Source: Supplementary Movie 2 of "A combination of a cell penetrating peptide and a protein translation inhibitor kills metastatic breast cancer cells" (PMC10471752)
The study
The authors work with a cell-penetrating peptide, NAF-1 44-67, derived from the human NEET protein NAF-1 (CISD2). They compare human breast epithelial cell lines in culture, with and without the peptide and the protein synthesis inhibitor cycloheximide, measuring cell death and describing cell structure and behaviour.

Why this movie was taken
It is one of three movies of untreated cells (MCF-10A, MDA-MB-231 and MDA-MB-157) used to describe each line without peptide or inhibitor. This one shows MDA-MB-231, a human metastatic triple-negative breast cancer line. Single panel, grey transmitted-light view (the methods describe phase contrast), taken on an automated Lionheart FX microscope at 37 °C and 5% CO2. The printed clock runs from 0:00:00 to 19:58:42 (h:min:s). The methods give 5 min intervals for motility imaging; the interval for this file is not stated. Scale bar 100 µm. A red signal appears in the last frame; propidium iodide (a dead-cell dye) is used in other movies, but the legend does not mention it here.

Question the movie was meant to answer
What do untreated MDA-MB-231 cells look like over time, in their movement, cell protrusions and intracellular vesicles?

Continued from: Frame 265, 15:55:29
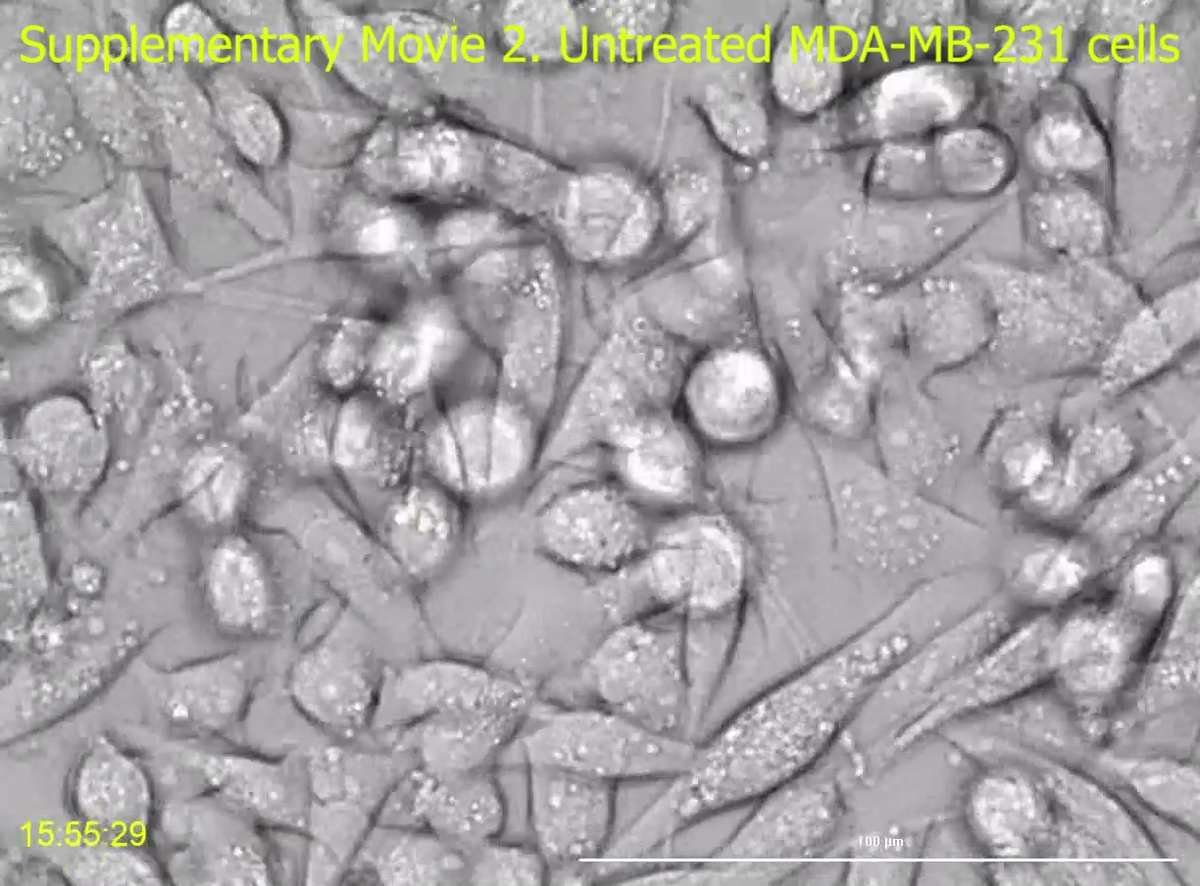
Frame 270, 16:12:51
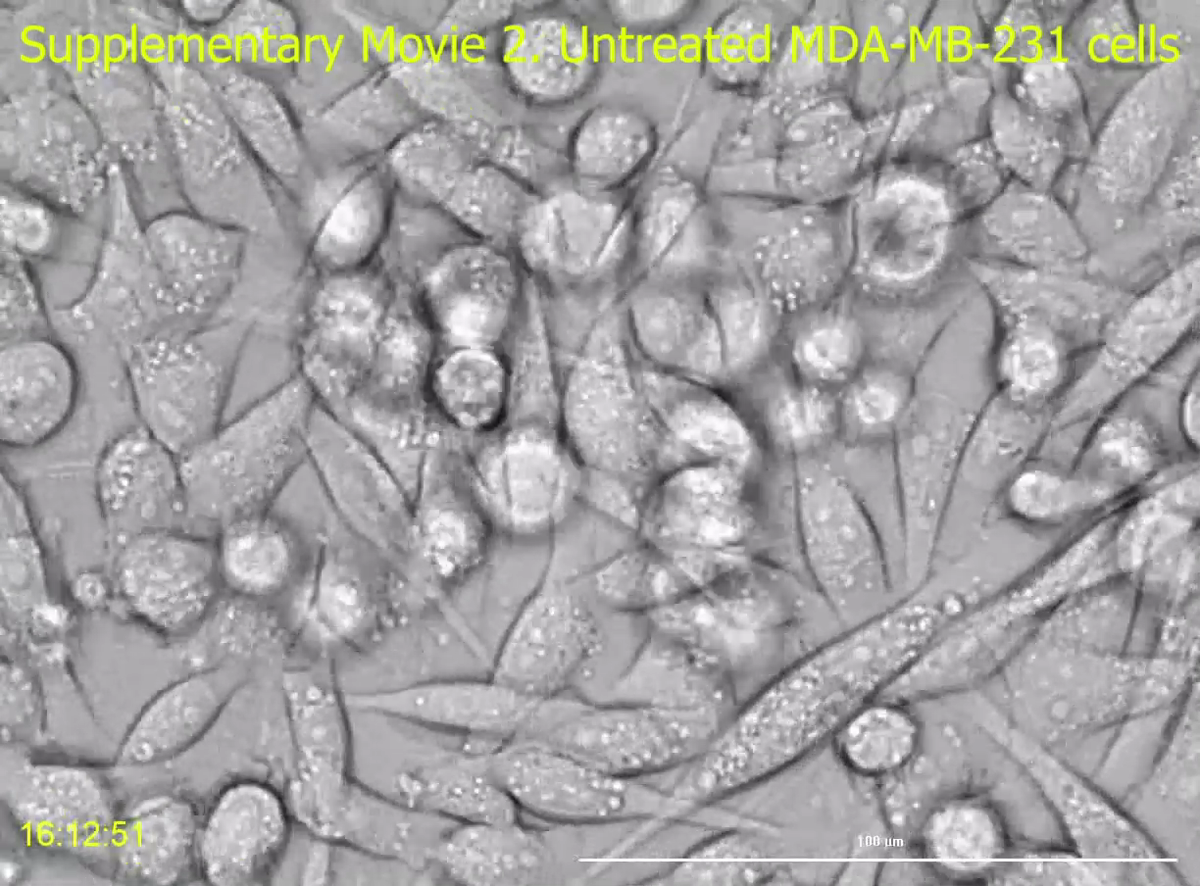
The adherent MDA-MB-231 cells are remodelling their grip within minutes. Right of centre, a thin, broad cell about 20 µm wide pulls in its sides and is a narrow spindle by 16:04, staying that way through 16:12. Lateral adhesions probably released while actomyosin gathered the lamella into a polarised body. The vesicle-packed spindle below keeps its granules as its upper tip moves forward by roughly 6 to 8 µm, so a heavy vesicle load does not prevent protrusion.

The rounded cells move differently. One granular sphere appears beside that spindle between 16:04 and 16:08, too quickly for typical crawling, so it probably drifted in. In the central cluster, two touching rounded cells turn from oblique to upright by 16:08, suggesting loose contact rather than firm anchorage.

The straight-edged pair at upper right is obscured by a large round cell by 15:59 and I cannot follow it afterwards, so its division remains unproven.

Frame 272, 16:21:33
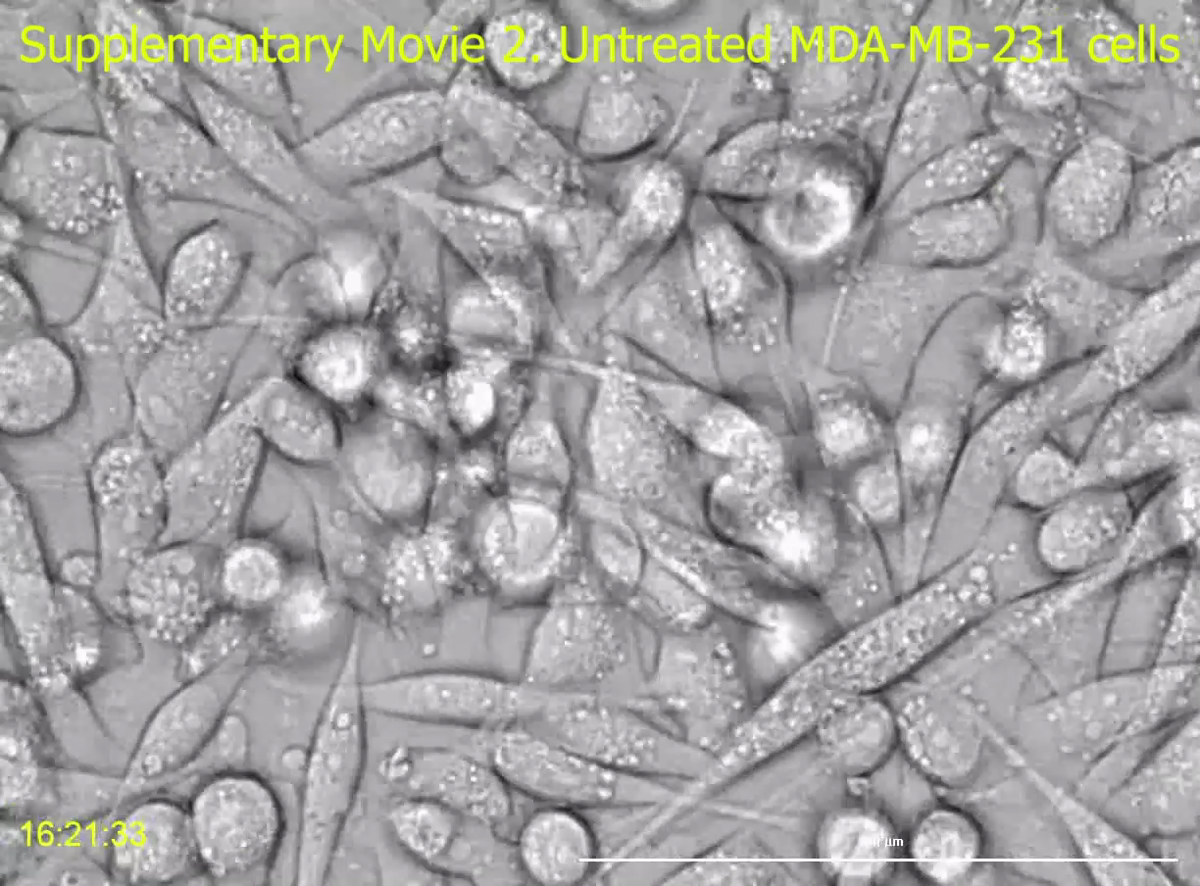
The adherent MDA-MB-231 cells keep exchanging broad, multi-edged adhesion for polarised shapes. At upper left, an angular cell pulls in its sides by 16:17 and is a smooth teardrop by 16:21, narrowing from about 18 to 12 µm. At lower left, a blunt, column-like cell touching its neighbour becomes a free spindle tapering toward its upper tip, mostly after 16:17. Actomyosin contraction with release of lateral adhesions, and little E-cadherin to hold neighbours, would allow this within minutes.

The vesicle-packed spindle advances another 8 to 10 µm and its front broadens. Its granules move with the cell body, which supports whole-cell translocation rather than tip extension alone.

A large rounded cell at upper right shifts about 16 µm toward the centre without a visible lamella, probably drifting or being carried. The touching central pair is no longer recognisable by 16:17, fitting loose contact. Beside the vesicle-packed spindle, a sphere loses its refractility, but focus change could mimic spreading. I see no cleavage.

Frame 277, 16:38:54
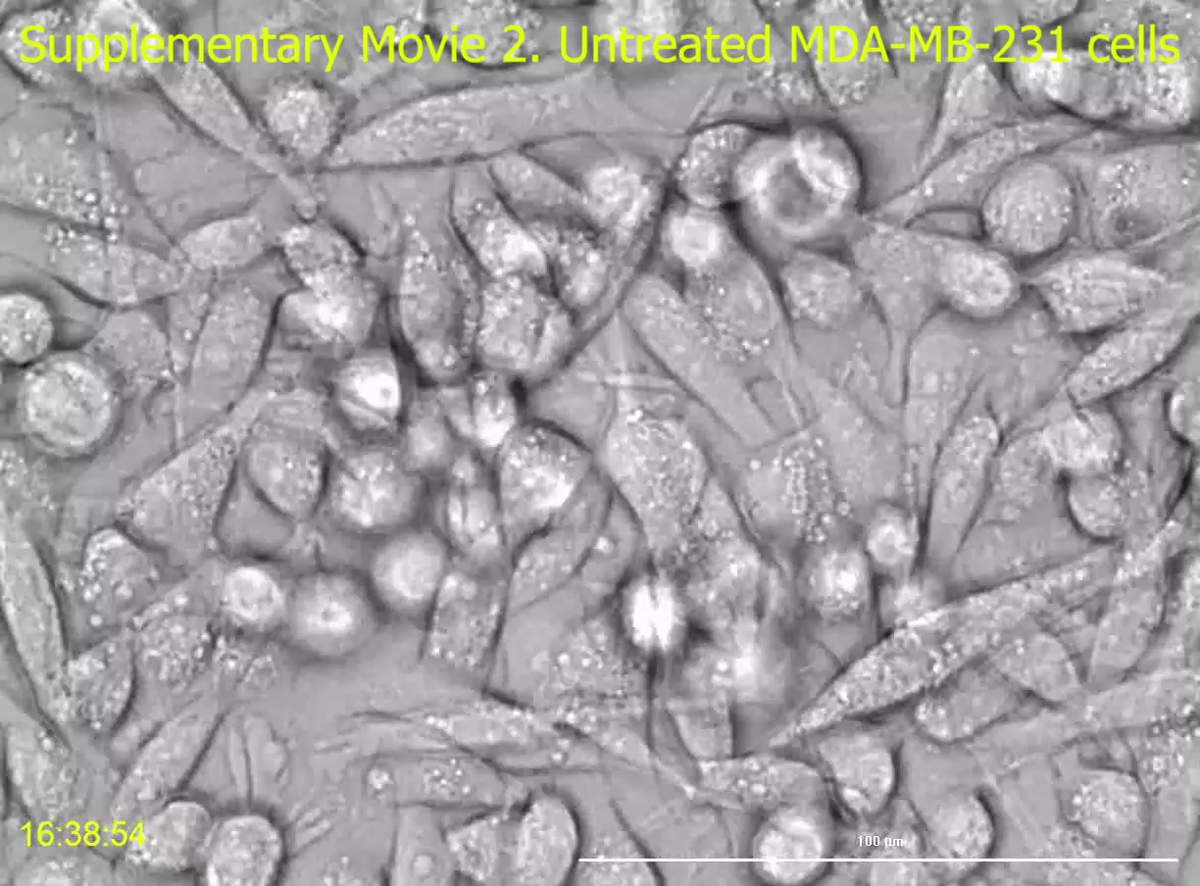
The vesicle-packed MDA-MB-231 cell now completes the crawling cycle at its rear. Its long trailing tail shortens by roughly 30 µm, mostly between 16:25 and 16:34, while its upper front moves on by about 15 to 20 µm. Rear adhesions probably let go and actomyosin tension pulled the tail into the body. The granules travel with the body, so a heavy vesicle load does not prevent full translocation.

In the central cluster, a teardrop cell and the rounded cell below it come together by 16:25, flatten against each other along a curved interface until 16:34, and are apart by 16:38. They were already two cells at the start, so this is probably transient, weak adhesion rather than cytokinesis. Unlike the earlier cleavages, no single smooth sphere came first, so a two-lobed outline on its own does not show division.

The large ring-like rounded cell at upper right remains intact with a smaller cell against it; contact or overlap explains this without engulfment.

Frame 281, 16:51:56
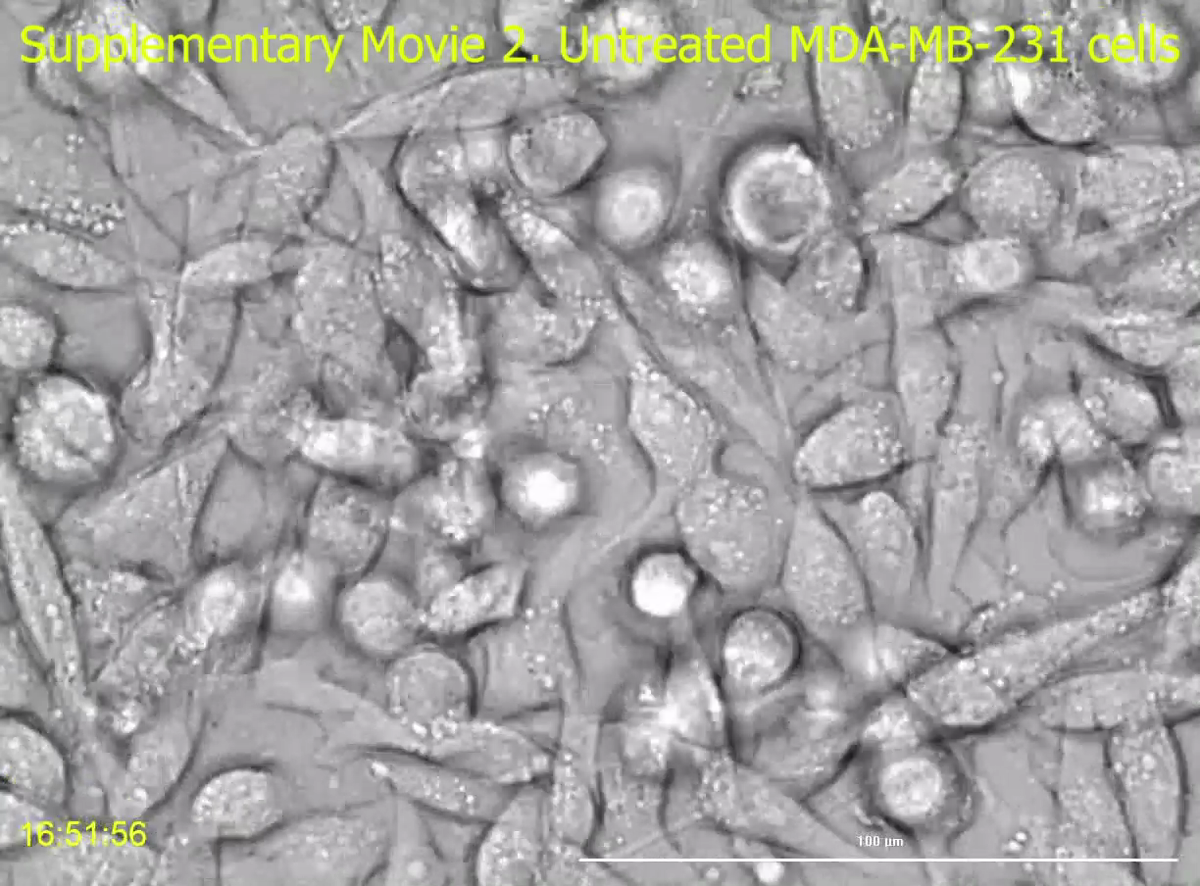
The adherent MDA-MB-231 cells flatten and retract within minutes while loosely held spheres change partners above them. In the centre, an oval, vesicle-rich cell is compact at 16:43, widens with an indistinct edge by 16:47 and is a thin sheet with scattered granules by 16:51. A neighbouring granular cell keeps a sharp outline throughout, so focus alone is an unlikely cause; Arp2/3-driven lamella extension and new integrin adhesions probably spread it.

The vesicle-packed spindle pulls its lower end in by roughly 20 µm and ends with a blunt rear, suggesting further rear release and contraction.

Just below the spreading cell, one large rounded mass at 16:43 resolves into a bright sphere over an angular cell by 16:47, and the two are apart by 16:51. Overlap explains this better than cleavage, since no furrow is visible. The ring-like cell stays intact and has parted from the smaller cell against it by 16:47, further evidence against engulfment.

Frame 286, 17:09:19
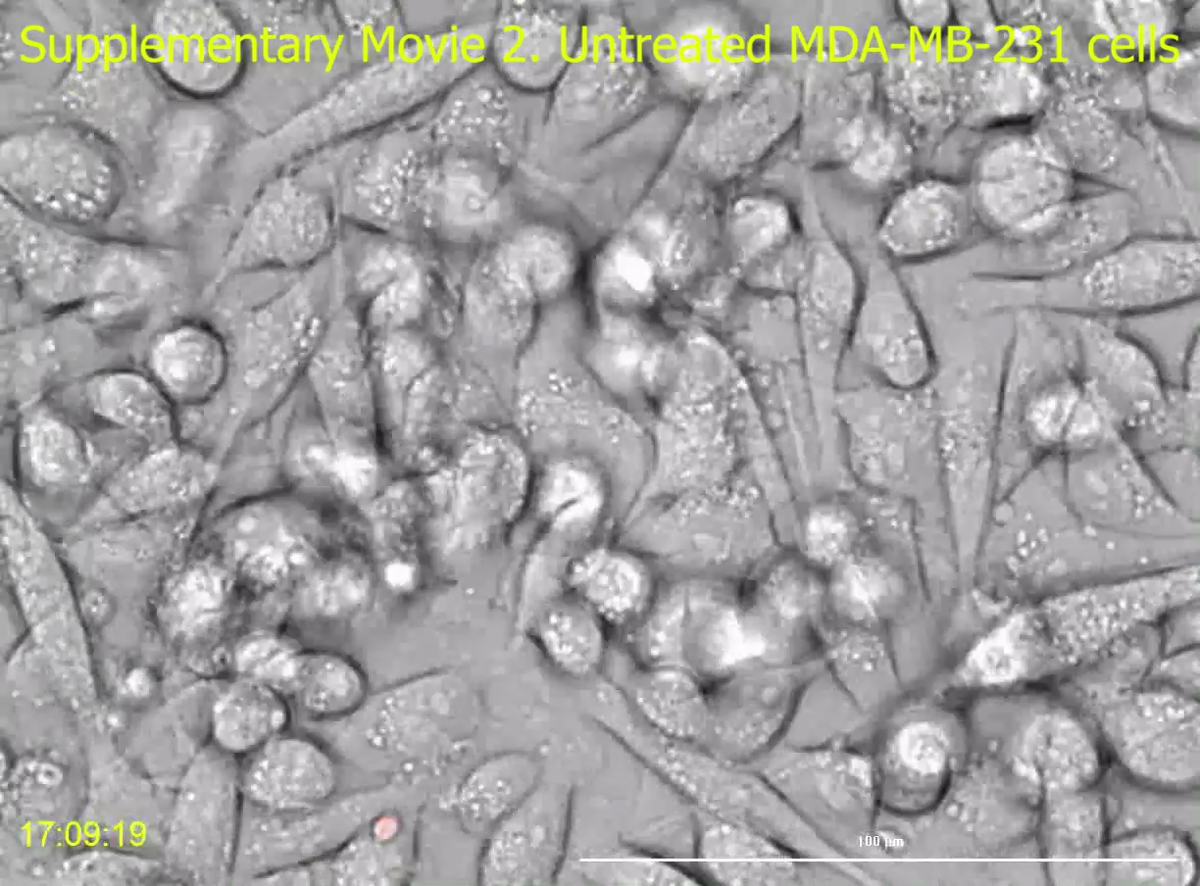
The MDA-MB-231 culture is separating into heaps and gaps as loosely held rounded cells gather. Those at lower left pack into a clump by 17:04 and others form a curved chain by 17:09, baring a patch of substrate about 25 µm across between them. Weak cell-cell adhesion and passive transport probably bring the spheres together, while flat cells leave or contract.

The newly spread central cell stays thin at 16:56, which supports real spreading. It then gains a sharply bounded margin and concave sides by 17:09, its granules staying in an arc, probably around the nucleus. Its vesicle-rich neighbour loses a long tail and broadens by 17:00, consistent with rear release plus new lamella.

The sphere overlying the central cell shows a dark cleft that deepens from 17:04 to 17:09. This could be a fold, overlap or early cleavage; no separated daughters are visible. A fluorescent body about 4 µm across enters from the lower edge; if propidium iodide is present, it is probably a condensed dead nucleus or DNA debris.

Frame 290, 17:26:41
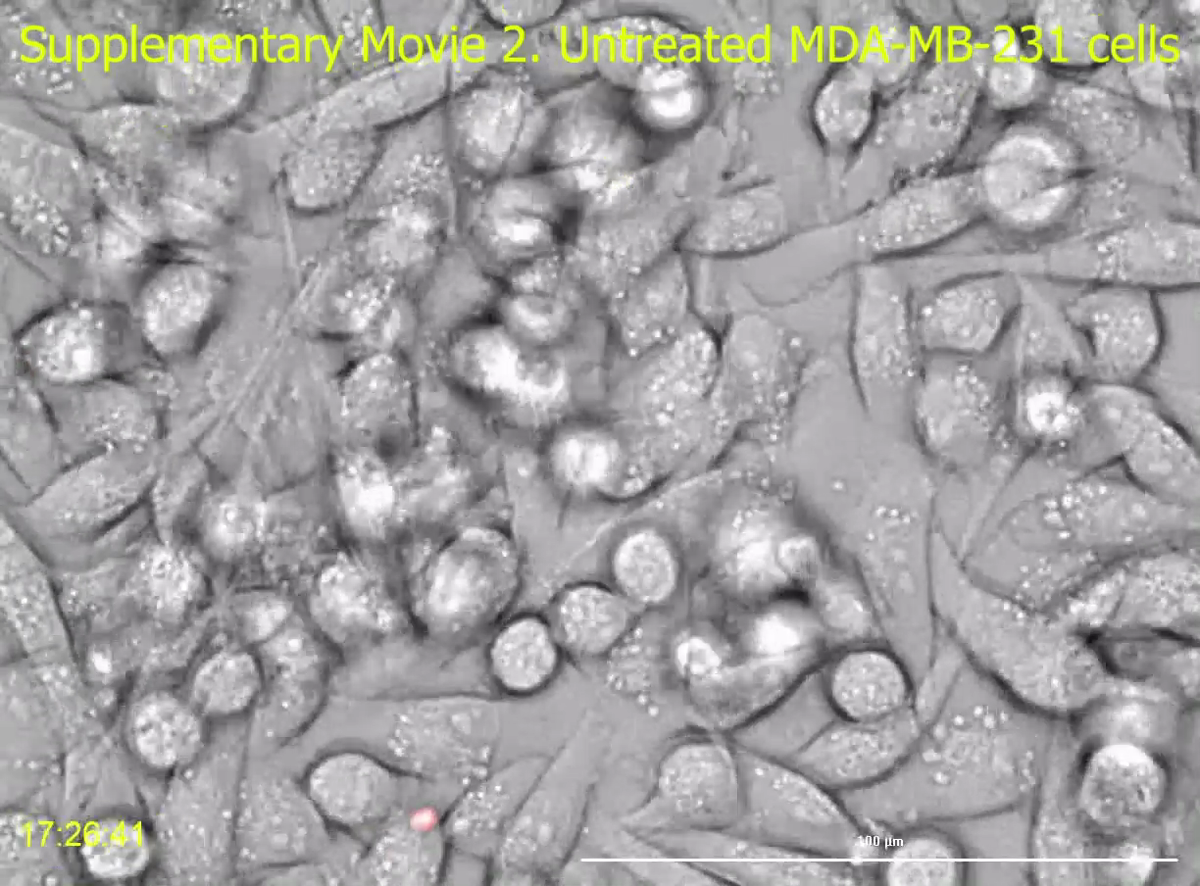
Rounded MDA-MB-231 cells keep swapping partners, so last interval's heaps were temporary. The lower-left clump touches the mass beside it at 17:13, then loosens into separate spheres by 17:22, while about six spheres line up in a column above centre by 17:26. Weak adhesions and passive transport explain this exchange better than stable junctions.

Adherent cells continue remodelling. Near the centre, a granular teardrop, followed tentatively through crowding, loses its taper and is round by 17:26, between two other spheres. Release of its attachment and cortical contraction would do this, with or without mitosis. To its right, converging spindle tails give way to a smooth area with scattered granules and a faint margin, probably a thin lamella rather than bare substrate.

The sphere with the dark cleft remains one body beside or above a granular adherent cell, with no daughters, so early cleavage is now less likely. The fluorescent body drifts about 7 µm and becomes irregular, fitting loose debris.

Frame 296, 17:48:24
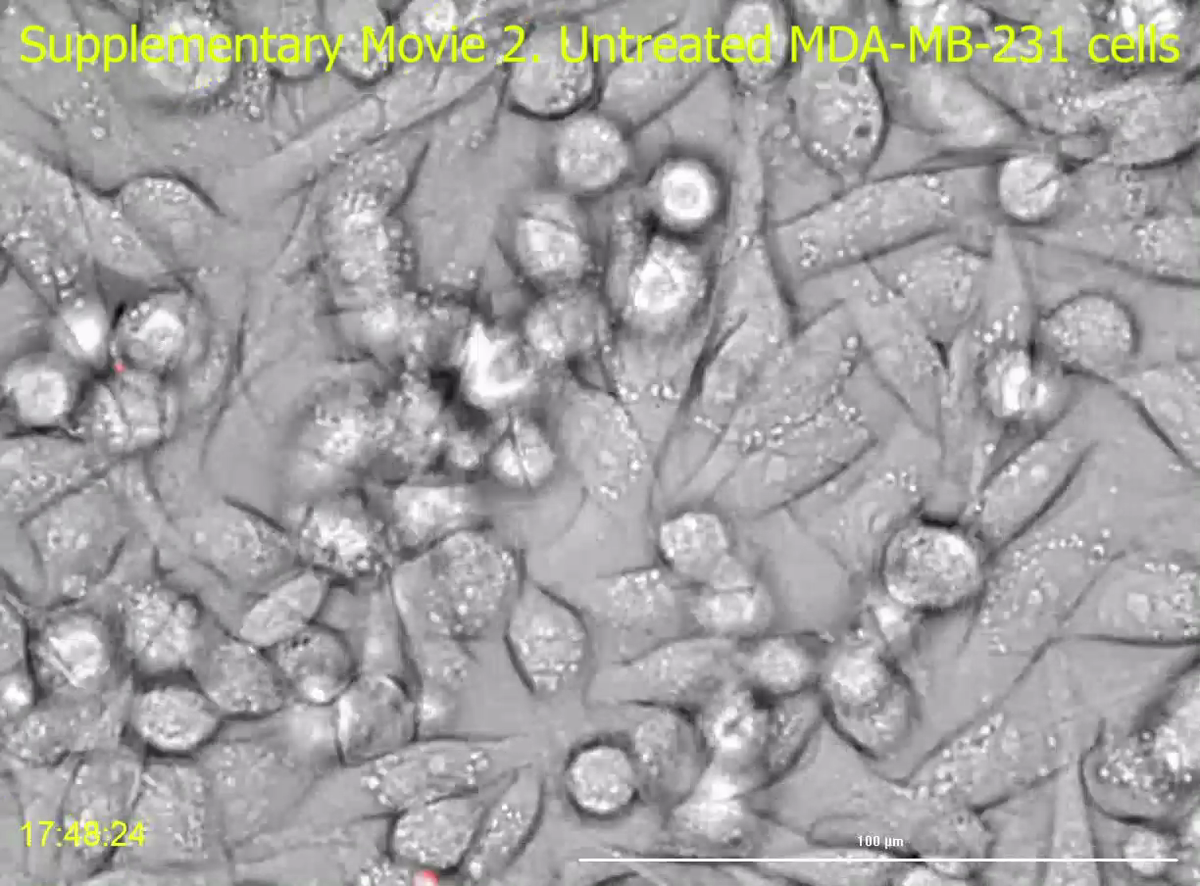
MDA-MB-231 cells pass from the crawling layer into the rounded population by releasing their grip. At right of centre, a curved adherent cell over 30 µm long shortens to an oval by 17:35 and a lens by 17:39. At 17:44 it is a sphere about 17 µm wide, sharp in the upper focal plane. This progressive withdrawal over about 15 minutes fits adhesion release and cortical actomyosin contraction, either for mitosis or simple detachment; no division is visible.

Focus at 17:44 also resolves the bright central heap into mostly whole granular spheres joined in a diagonal chain, so its ragged glare was mainly stacking, not widespread death. Below it, adherent cells shift and leave bare substrate by 17:39, while others align as oblique spindles.

One cell near the upper edge shows several dark vacuoles at 17:48, unlike the usual bright granules; macropinosomes are possible. A fluorescent speck among rounded cells at upper left is probably debris.

